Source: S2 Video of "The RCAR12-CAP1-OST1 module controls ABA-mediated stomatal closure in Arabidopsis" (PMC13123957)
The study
The authors ask how the drought hormone abscisic acid (ABA) is linked to the actin cytoskeleton in Arabidopsis guard cells, the paired cells around each stomatal pore. They study CAP1 (cyclase-associated protein 1), from a protein family known to act on actin.

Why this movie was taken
It shows actin in living leaf guard cells of the cap1-1 mutant (T-DNA line SALK_112802), cited for normal conditions without added drug or ABA. Companion movies show wild type (Col-0) and a CAP1 overexpression line. Green is Lifeact-GFP, expressed from a UBQ promoter, which labels filamentous actin. Leaves of 3 to 4-week-old plants were kept in stomatal opening buffer, then imaged on a spinning disk confocal with a 60x oil objective. Single panel, 21 frames. Two red clocks are printed at top left; the lower appears to run from 02.000 to 42.001, probably seconds, so about 2 s per frame (unit and interval not stated). No scale bar is visible.

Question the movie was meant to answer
How are actin filaments arranged in cap1-1 guard cells, and how much, if at all, do they change over the recording?

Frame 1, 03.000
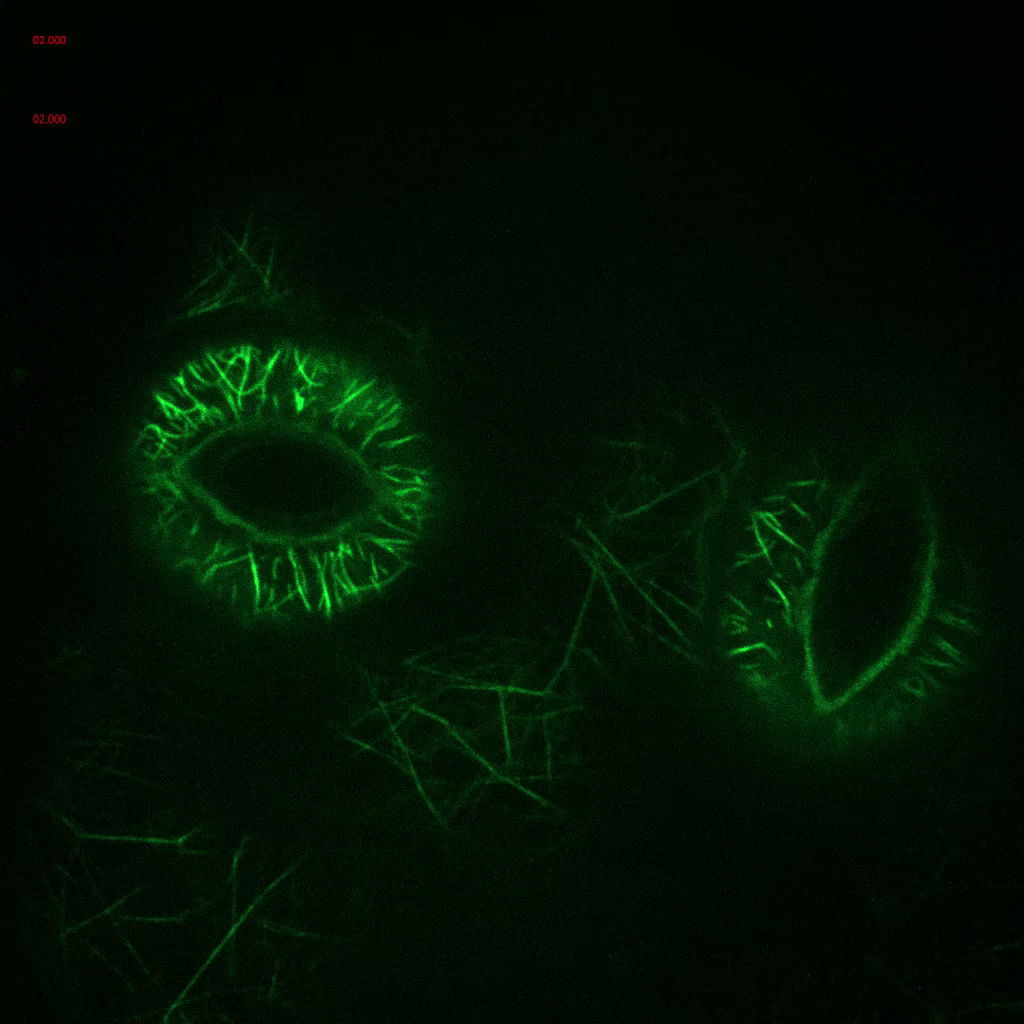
Two stomata sit among epidermal pavement cells in a cap1-1 leaf, each made of two guard cells around a pore. Guard cells open the pore by taking up ions and water and swelling against stiff, thick pore-side walls; ABA reverses this during drought. From other work, actin in open guard cells tends to run radially across the cell cortex and reorganises into a more random or longitudinal array as ABA closes the pore. That remodelling needs filaments to be severed and their monomers recycled, and CAP proteins help by recharging ADP-actin with ATP, alongside ADF/cofilin. Loss of CAP1 might therefore slow turnover, which is what a time series can test.

The stomata appear open, as expected after opening buffer, although the dark lens could partly be the outer ledge opening at this focal plane. Lifeact-GFP shows mostly short filaments or bundles fanning from the pore side toward the outer wall, with some branched-looking crossings and one compact bright clump in the better-focused pair. The fainter line edging the pore is probably cortical cytoplasm, perhaps with wall autofluorescence. Neighbouring pavement cells carry a sparser mesh of long, straight cables. One frame cannot show turnover.

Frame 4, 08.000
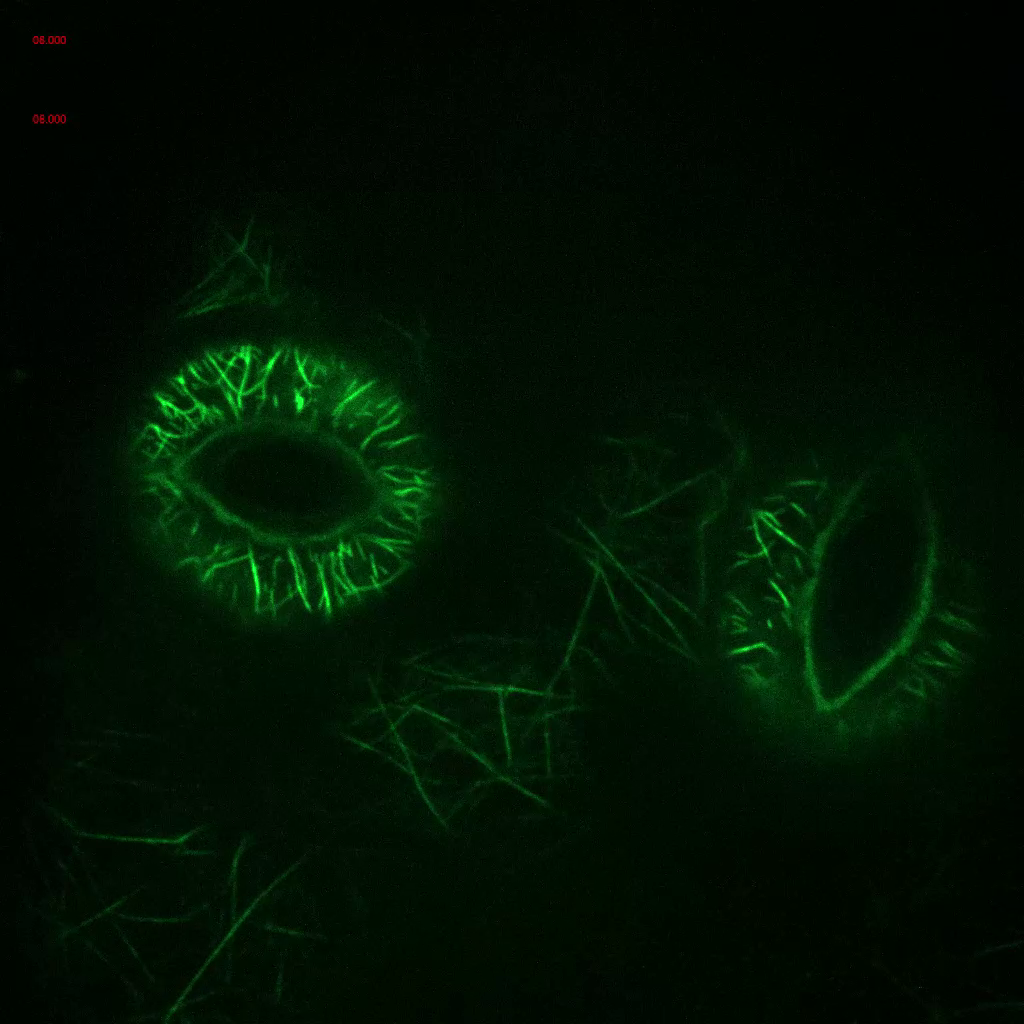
Over about six seconds (if the clock reads seconds), the cap1-1 guard cells keep most of their actin array in place. The same radial bundles, forks and crossings can be matched one to one in the better-focused pair, and the bright clump neither disperses nor travels. Change is limited to fine detail: the curled filaments near one end of that stoma alter shape slightly, and a few faint strands become clearer or dimmer, which small focus shifts could also explain. In the pavement cells most long cables also hold their positions, but a bent cable in the cell below this stoma begins to part at its kink, and some thinner strands above the stoma fade.

In Arabidopsis hypocotyl epidermis, single cortical filaments grow at about 1.7 micrometres per second and last 15-20 s before severing dismantles them (PMC13280191). In guard cells of open stomata growth is slower, about 0.4 micrometres per second, and radial filaments tend to be bundled and retained (PMC6600335). The persistence here could therefore be ordinary for radial bundles, or could reflect slowed turnover without CAP1; wild type is needed to judge. The pores keep their width, as expected, since guard-cell swelling and shrinking take minutes.

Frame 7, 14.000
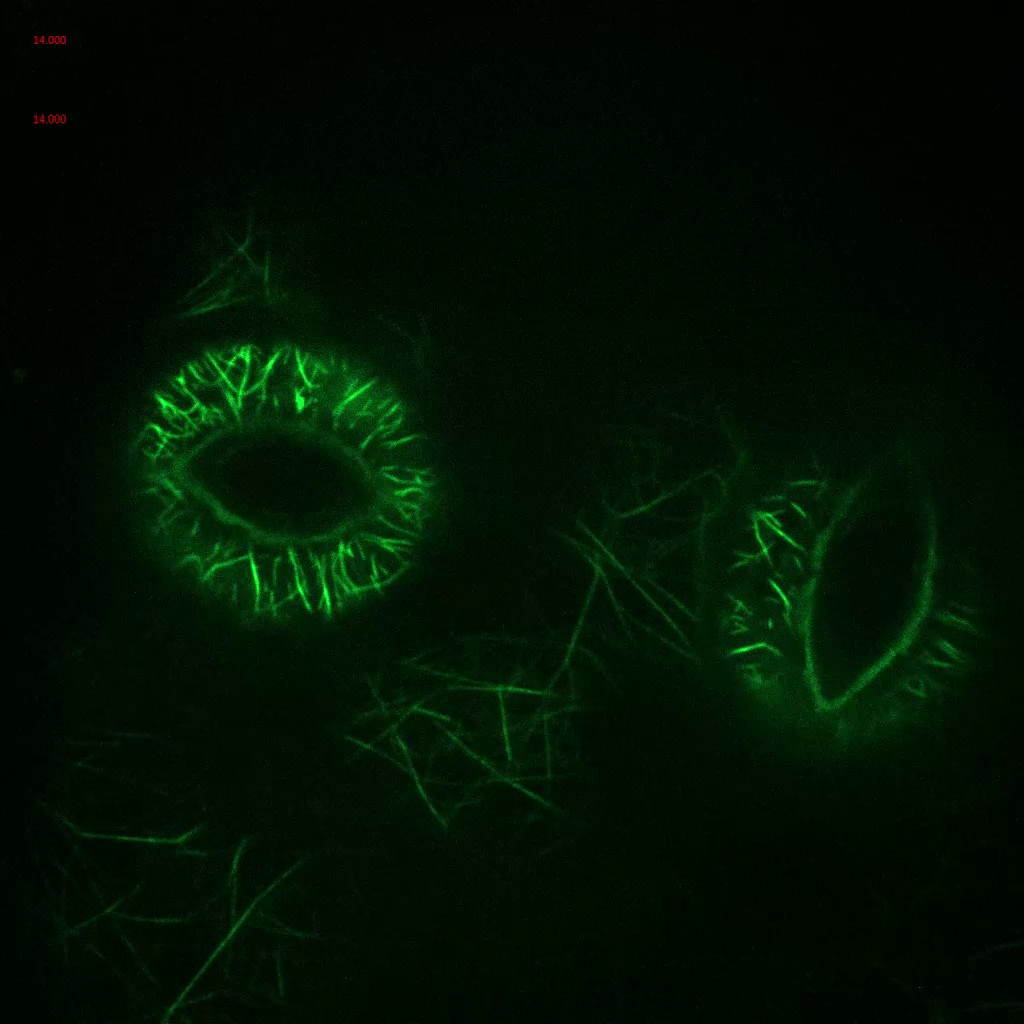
The cap1-1 guard cells still hold their radial actin framework, but they remodel it locally. In the better-focused stoma most bundles, forks and the bright clump can still be matched. A bent strand in the lower guard cell becomes more continuous, and a few short strands near the outer edge of the upper one look more joined, perhaps through filament growth or bundling, although slight focus changes could contribute. In the second stoma, a short strand appears across an existing oblique one and makes a crossing; neighbouring strands stay equally sharp, so a new filament or one swinging in from deeper cytoplasm is more likely than a general focus shift.

The clearest change is in the pavement cell below the better-focused stoma. The bent cable that had begun to part is now two offset pieces, and the short upper piece pivots to a shallower slope, away from the lower one. Severing, or myosin-driven sliding of overlapping filaments, could do this, and Lifeact cannot tell which. Actin is therefore not frozen without CAP1, but whether remodelling is slower than normal still needs the wild-type comparison. Both pores keep their width.

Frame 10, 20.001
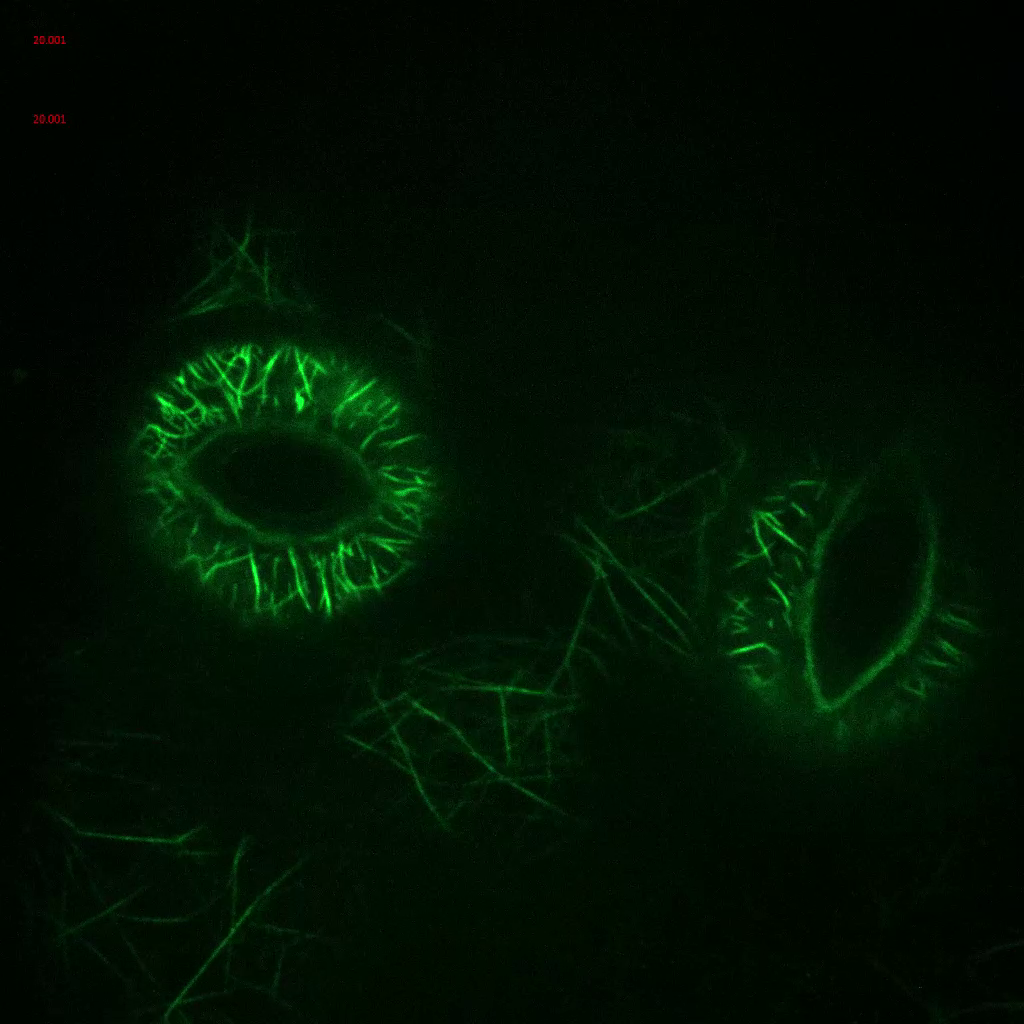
The pavement cell below the better-focused stoma reverses the cable break seen earlier. The short upper piece swings back to a steeper slope, in line with the lower one, and by now the two form one nearly continuous cable again. A return within seconds favours overlapping filaments that slide, pivot and re-zip over a permanent cut, although a severed end could also re-anneal or bundle back on.

The cap1-1 guard cells still keep their radial framework, forks and bright clump. One strand beside the clump swings round to reach further toward the pore side, a faint strand begins to rise from the bent strand of the lower guard cell toward the pore, and in the second stoma the new crossing becomes a symmetrical X. Fine filaments thus probably keep growing or shifting among longer-lived bundles. Losing CAP1 leaves cable movement and some fine remodelling intact here, but this does not measure monomer recycling, the step CAP proteins are known to support. Both pores hold their width.

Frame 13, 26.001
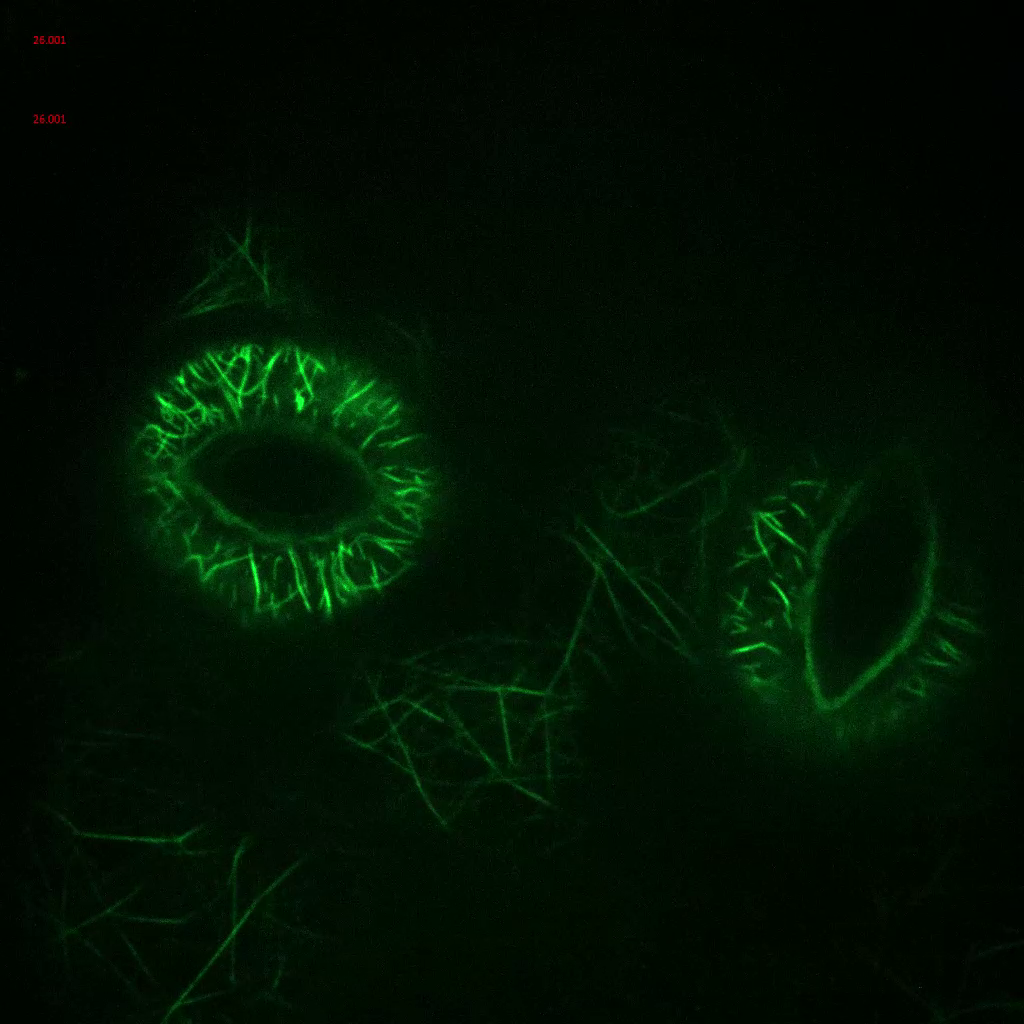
The pavement-cell cable below the better-focused stoma comes apart again at the same place. This time the upper piece keeps its steep slope; it is the lower piece that moves, its upper part shifting sideways away over the six seconds and looking frayed at the tip before it points past its former partner. Separating, realigning and separating again at one site suggests two overlapping bundles that zip and unzip, probably under myosin pulling or cytoplasmic streaming. Re-severing at a weak, freshly rejoined junction remains possible.

The cap1-1 guard cells again keep their thick radial bundles, main forks and bright clump, now for more than 20 s if the clock reads seconds. Finer strands are the part that changes. In the lower guard cell of the better-focused stoma, the faint strand rising from the bent strand brightens and reaches a short strand nearer the pore, linking the two. In the second stoma, the X loses one arm and a neighbouring arm lengthens, leaving a Y. Some of this could be strands crossing the focal plane. This is a stable bundle framework with local remodelling, but not yet evidence that losing CAP1 slows turnover. Both pores hold their width.

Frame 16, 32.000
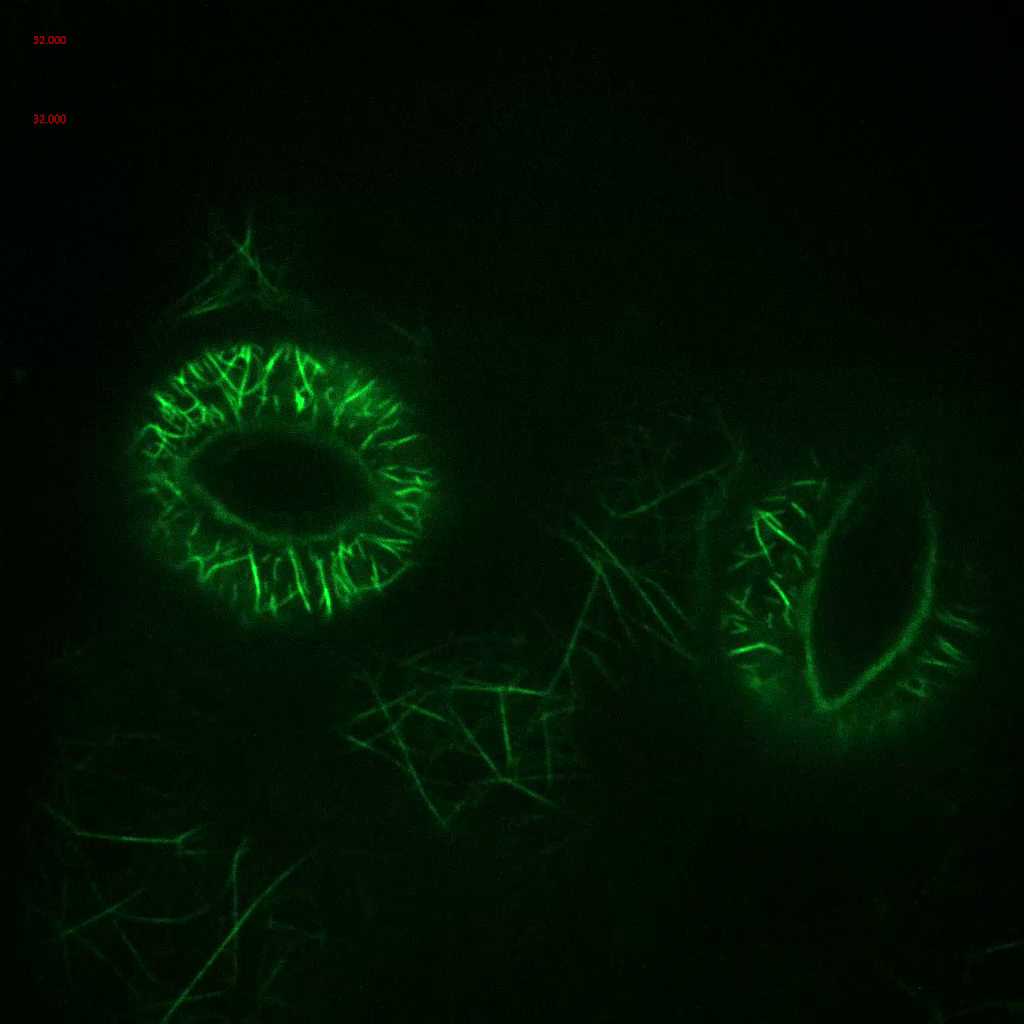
The cap1-1 upper guard cell of the better-focused stoma adds a new fine strand to a bundle framework that has now lasted about 30 s, if the clock reads seconds. In the previously empty gap between the bright clump and the next radial bundle, a short strand appears and within about 2 s bends into a hook. Neighbouring bundles stay equally sharp, so a new filament, or one swinging up from deeper cytoplasm, is more likely than a general focus shift. The thin strand beside the clump also extends toward the pore. The main forks, the clump and the radial bundles of the lower guard cell stay put.

The pavement cells rearrange as well. Above this stoma, an upright strand fades while the slanting strand it had met thickens and curves, as if the two zip together. Below the stoma, the upper piece of the unzipping cable now pivots to a shallower slope, and the tip of the lower piece extends up past it, so the two are clearly misaligned. Loose cables probably yield to myosin or streaming forces, whereas guard-cell bundles may be better crosslinked or anchored. Both pores hold their width.

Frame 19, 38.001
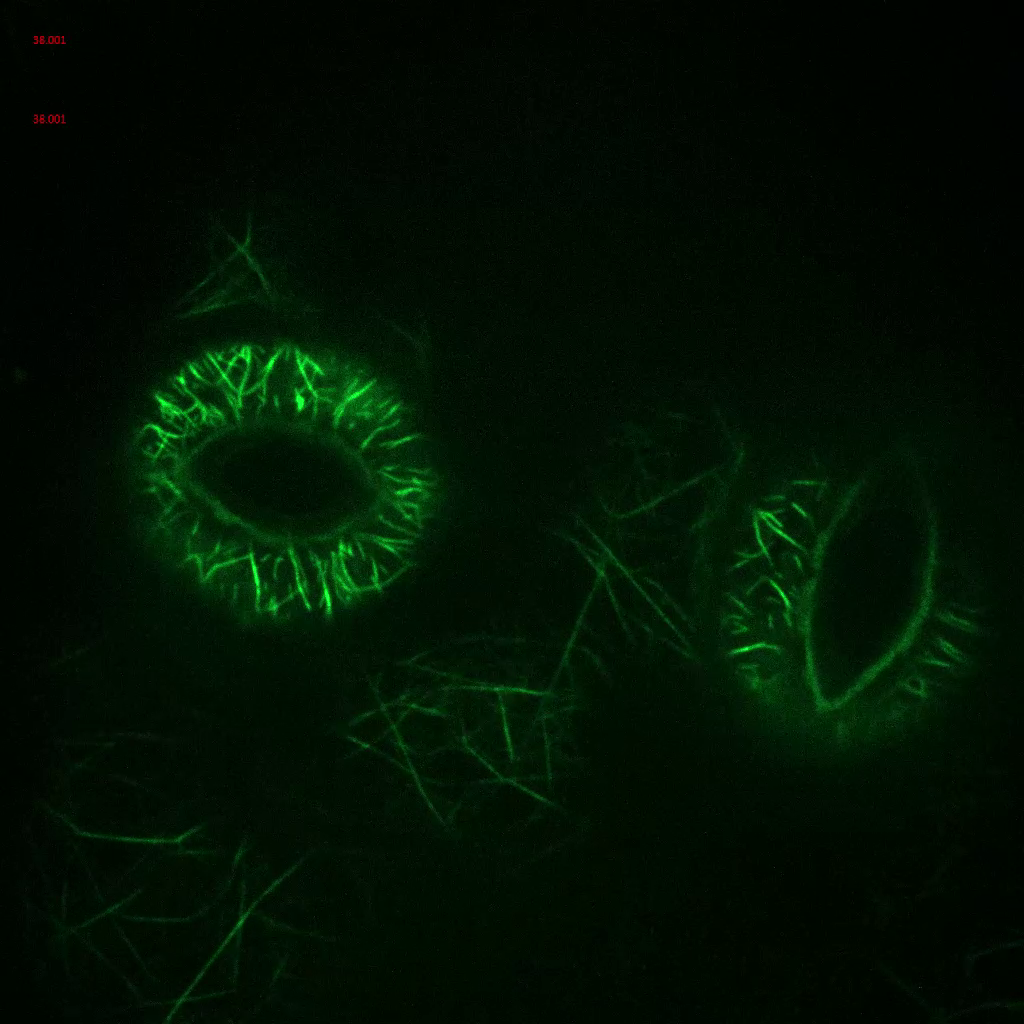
The cap1-1 guard cells now join fine strands into new links. In the better-focused stoma, the hooked strand in the gap beside the bright clump moves over to the clump's neighbouring strand, and within about 6 s (if the clock reads seconds) two thin branches bridge the gap toward the next radial bundle. In the second stoma, the arm of the Y-shaped crossing lengthens, then is gone from the crossing as a faint bent strand joins the tip of a bright neighbour. Filament growth with bundling, or strands pulled sideways and caught by crosslinkers, would fit either change. The radial bundles, forks and clump stay in place.

In the pavement cell below, the lower piece of the repeatedly parting cable loses its upper part within about 2 s and ends in a sharply kinked tip, which persists while its shaft shifts back sideways. Neighbouring cables stay sharp, so a general focus shift is unlikely. Severing, perhaps by ADF/cofilin, is possible, but the kink and the sideways shift also fit a bundle pulled aside or tilted out of focus. Even a real cut would not show that monomer recycling is normal. Both pores hold their width.

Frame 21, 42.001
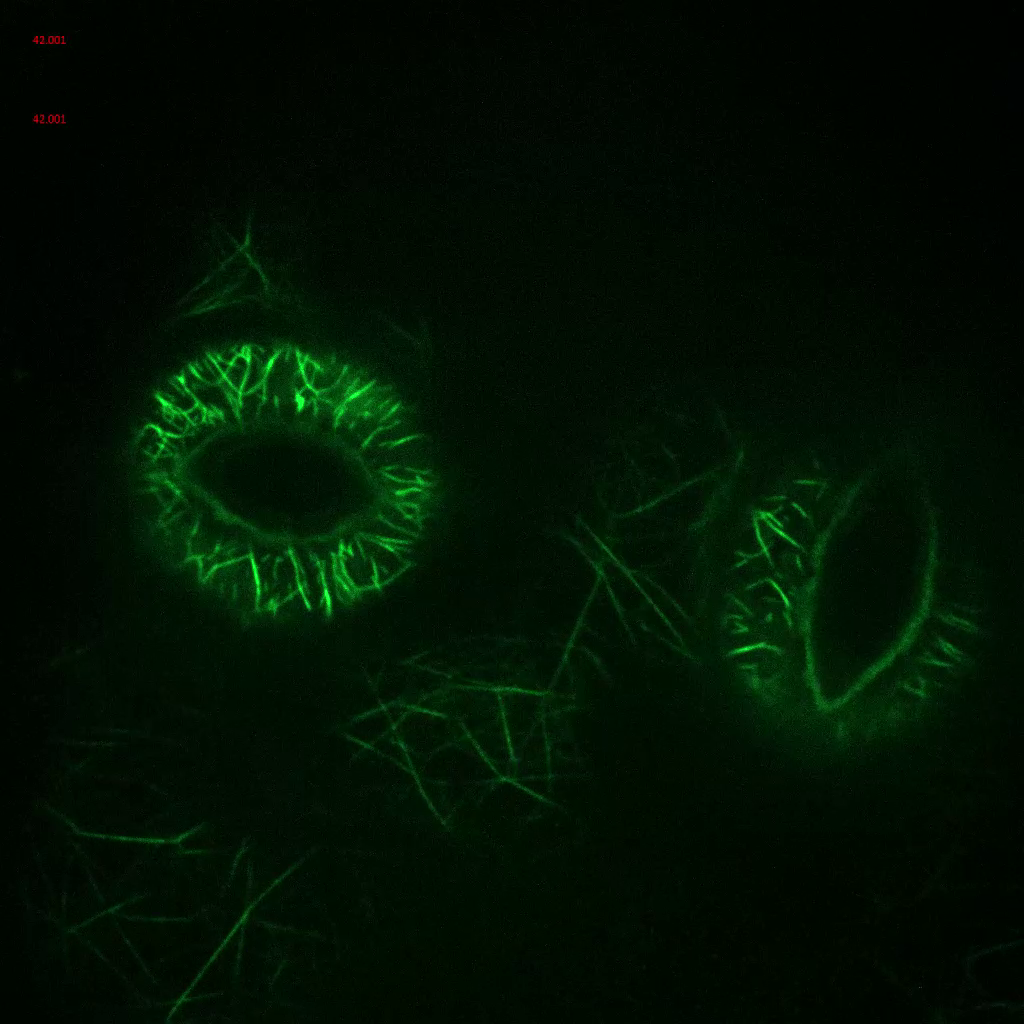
The pavement cell below the better-focused stoma rebuilds the part of the cable that seemed lost. Within about 2 s, if the clock reads seconds, the lower piece straightens, shifts sideways again and reaches up to the end of the upper piece; a small gap reopens by the end, but most of the extension remains. This makes temporary displacement, unzipping or tilting out of focus at least as likely as severing, although regrowth along an old track could also be this fast. The adjacent upright strand now seems to reach the junction below, so cables here keep making and losing contacts.

The cap1-1 guard cells end with the same radial bundles, main forks and clump. Finer actin still moves: the branches bridging from beside the clump toward the next bundle shift and bend, and in the second stoma the strand attached to its bright neighbour swings to a shallower angle. Over about 40 s, losing CAP1 leaves a persistent framework with a minority of mobile fine strands. Whether turnover is slower needs measurement against wild type. Both pores hold their width.

